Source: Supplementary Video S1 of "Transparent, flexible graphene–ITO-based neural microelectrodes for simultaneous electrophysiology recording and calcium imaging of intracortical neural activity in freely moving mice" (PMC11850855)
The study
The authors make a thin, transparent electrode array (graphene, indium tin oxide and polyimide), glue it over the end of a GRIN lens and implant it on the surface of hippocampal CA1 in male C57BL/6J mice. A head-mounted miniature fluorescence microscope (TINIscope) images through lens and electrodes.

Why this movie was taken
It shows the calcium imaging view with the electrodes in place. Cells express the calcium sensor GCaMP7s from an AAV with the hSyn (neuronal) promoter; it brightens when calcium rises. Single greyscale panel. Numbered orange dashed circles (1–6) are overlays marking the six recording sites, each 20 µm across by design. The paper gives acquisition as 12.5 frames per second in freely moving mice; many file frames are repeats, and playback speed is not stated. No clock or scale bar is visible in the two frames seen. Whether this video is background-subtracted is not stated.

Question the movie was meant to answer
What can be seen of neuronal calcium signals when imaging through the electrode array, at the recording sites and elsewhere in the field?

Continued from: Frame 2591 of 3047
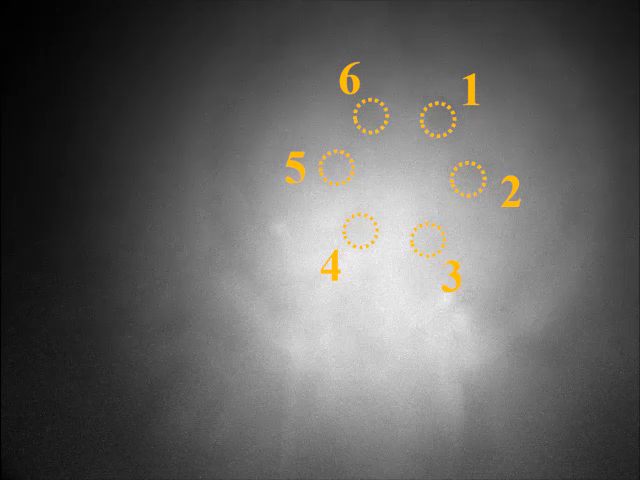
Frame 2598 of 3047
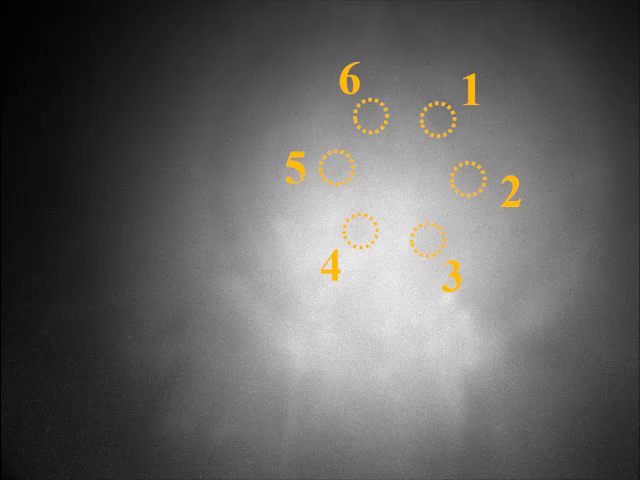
Nothing in the tissue changes measurably over these few frames. The spot about 50 µm outside sites 4 and 5, the sharp spot about 40 µm from site 3 and its softer neighbour some 18 µm farther out all keep about the same contrast against their surroundings, and the diffuse glow is level. They look slightly softer in this frame, but only within the frame-to-frame noise.

These cells lit up only some 10–20 frames earlier, and transients elsewhere in the movie take tens of frames to lose half their signal. A plateau this short is therefore expected, and it cannot tell whether spiking continues or has stopped. No soma is resolved inside a circle.

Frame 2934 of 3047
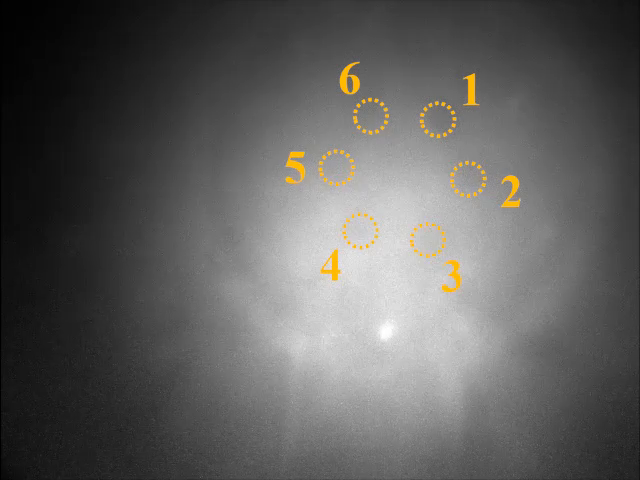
Bursting passed from cells beside site 3 to cells farther out, ending with one very bright neuron. The spot about 40 µm from site 3 first strengthened, peaking near frame 2629, probably with further bursts, then faded as calcium was cleared; its softer neighbour lasted longer. The cells at the rims of sites 6 and 1 also died away. The cell 60 µm beyond site 4 flared several times between about 2640 and 2870, rather than once or twice, and cells about 75 µm beyond that site joined it near the end.

Near 2821 a soma-sized spot lit up about 55–60 µm from sites 3 and 4. A second, about 8 µm from it and closer to the size and brightness record, rose from about 2870 and is now the brightest in the field, about 13% above its surroundings, although the haze has fallen. The neighbouring cell beyond site 4 barely moved, so two adjoining neurons probably fired in turn. Several cells on the side of sites 1–3 fired too, including one about 30 µm from site 3 and one about 50 µm from site 1.

The diffuse glow dipped, rose by about a tenth and subsided, in the margins as well, independently of the brightest cell. No soma is resolved inside a circle in this interval.

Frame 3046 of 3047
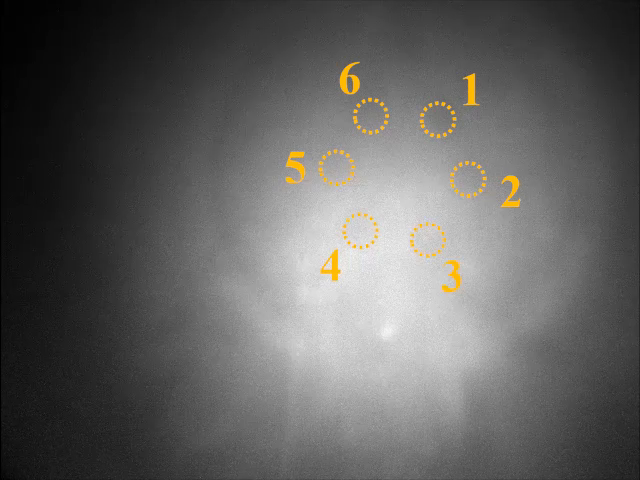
The neuron under site 3 has fired a third time. Inside that circle a soma-sized spot appeared at about frame 2989, reached about 4% above its surroundings near 3001 and is now fading. It sits where the earlier two transients did, so it is probably the same cell.

The bright soma about 60 µm from sites 3 and 4 stayed bright at first, then dimmed progressively without moving. It remains compact and distinct, at a little over half of its peak contrast. Its spiking probably slowed or stopped, letting pumps lower its calcium. The diffuse glow ends slightly higher than it began, after a brief rise near 2947, so this is not a general dimming.

Two spots about 40 and 50 µm beyond site 4 lit up together near 2971–2977; the nearer faded quickly, and they are probably two neurons bursting. The cell 60 µm beyond site 4 was faintly visible around then. Near the farther spot, a blurred patch about 20 µm wide is now bright, perhaps out-of-focus cells. On the other side, a cell about 60 µm outside site 2 remains active.

Across the movie, then, single-neuron transients are visible around the array and, at site 3, directly through an electrode.

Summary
CA1 neurons report their firing here through GCaMP7s: spikes admit calcium, the sensor brightens quickly, and pumps and buffers return it slowly toward rest. Compact, soma-sized transients sit on a diffuse, field-wide glow. Times are frame numbers, because the playback speed is unknown; resolved transients lose half their contrast in roughly 25–100 frames.

Individual neurons kept their own timing. A cell inside site 3 fired near 217, 967 and 3001. A cell beyond site 3 brightened by 169, was brightest near 493 and returned near 2527. The cell between sites 4 and 5 stood out at 79 and 1086, a group beyond site 4 at 1450, cells at the rims of sites 6 and 1 around 2430–2510, and a soma about 60 µm from sites 3 and 4 at 2934.

The glow rose by up to about 20%, with its highest levels near 600 and from about 1250 to 1900, and stayed low and fairly flat afterwards. It changed in the dim margins as well as near the array, often by 5–8% in six frames, which is quicker than the resolved cells decay. Light, focus or optical contact probably explains much of it. The brain also shifted beneath the array by up to about 9 µm, near 1357–1375, 1639–1675 and 1741–1795.

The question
Yes: neuronal transients are visible around the array and, at one site, through it. The clearest case is a soma-sized spot inside site 3, about 8 µm from its centre, seen three times at one position. It is fainter than the brightest cells elsewhere, about 4–7% above its surroundings against 13–15%, so it is easily missed by eye. A second neuron straddled the edge of site 6, and others lay just outside the rim of site 1 and 18–25 µm from sites 1 to 5. All six sites pass light but are about 2–4% dimmer inside, most at site 1, consistent with mild attenuation. The movie does not show whether any electrode recorded these cells.

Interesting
First, the same neuron fired repeatedly inside site 3, so this site and cell offer a direct optical–electrical pairing. Aligning the site 3 voltage with frames near 175–220, 955–970 and 2989–3001 would test whether its spikes were recorded. I am confident in the optical transient and have no evidence on the electrical side. Related work has paired transparent graphene electrodes with two-photon calcium imaging in CA1 (PMC9640218).

Second, resolved neurons departed from the summed glow: many fired after 2000 with the glow flat, while large glow changes came with few cells. The mismatch is clear. Whether any of the glow is neural is open; a calcium-independent reference channel, with local field potentials and head acceleration, would separate these.

Third, adjoining neurons fired in turn: two about 18 µm apart near 403 and 433, and two about 8 µm apart near 2821 and 2929. They may receive different inputs or represent different places. Confidence is moderate, since depth is unknown. Most of the brightest cells lie beyond sites 3 and 4, but activity also occurred near sites 1, 2, 5 and 6, so the bias is partial. Uneven expression, lens tilt or illumination could cause it; a focal stack and registered histology would distinguish these.

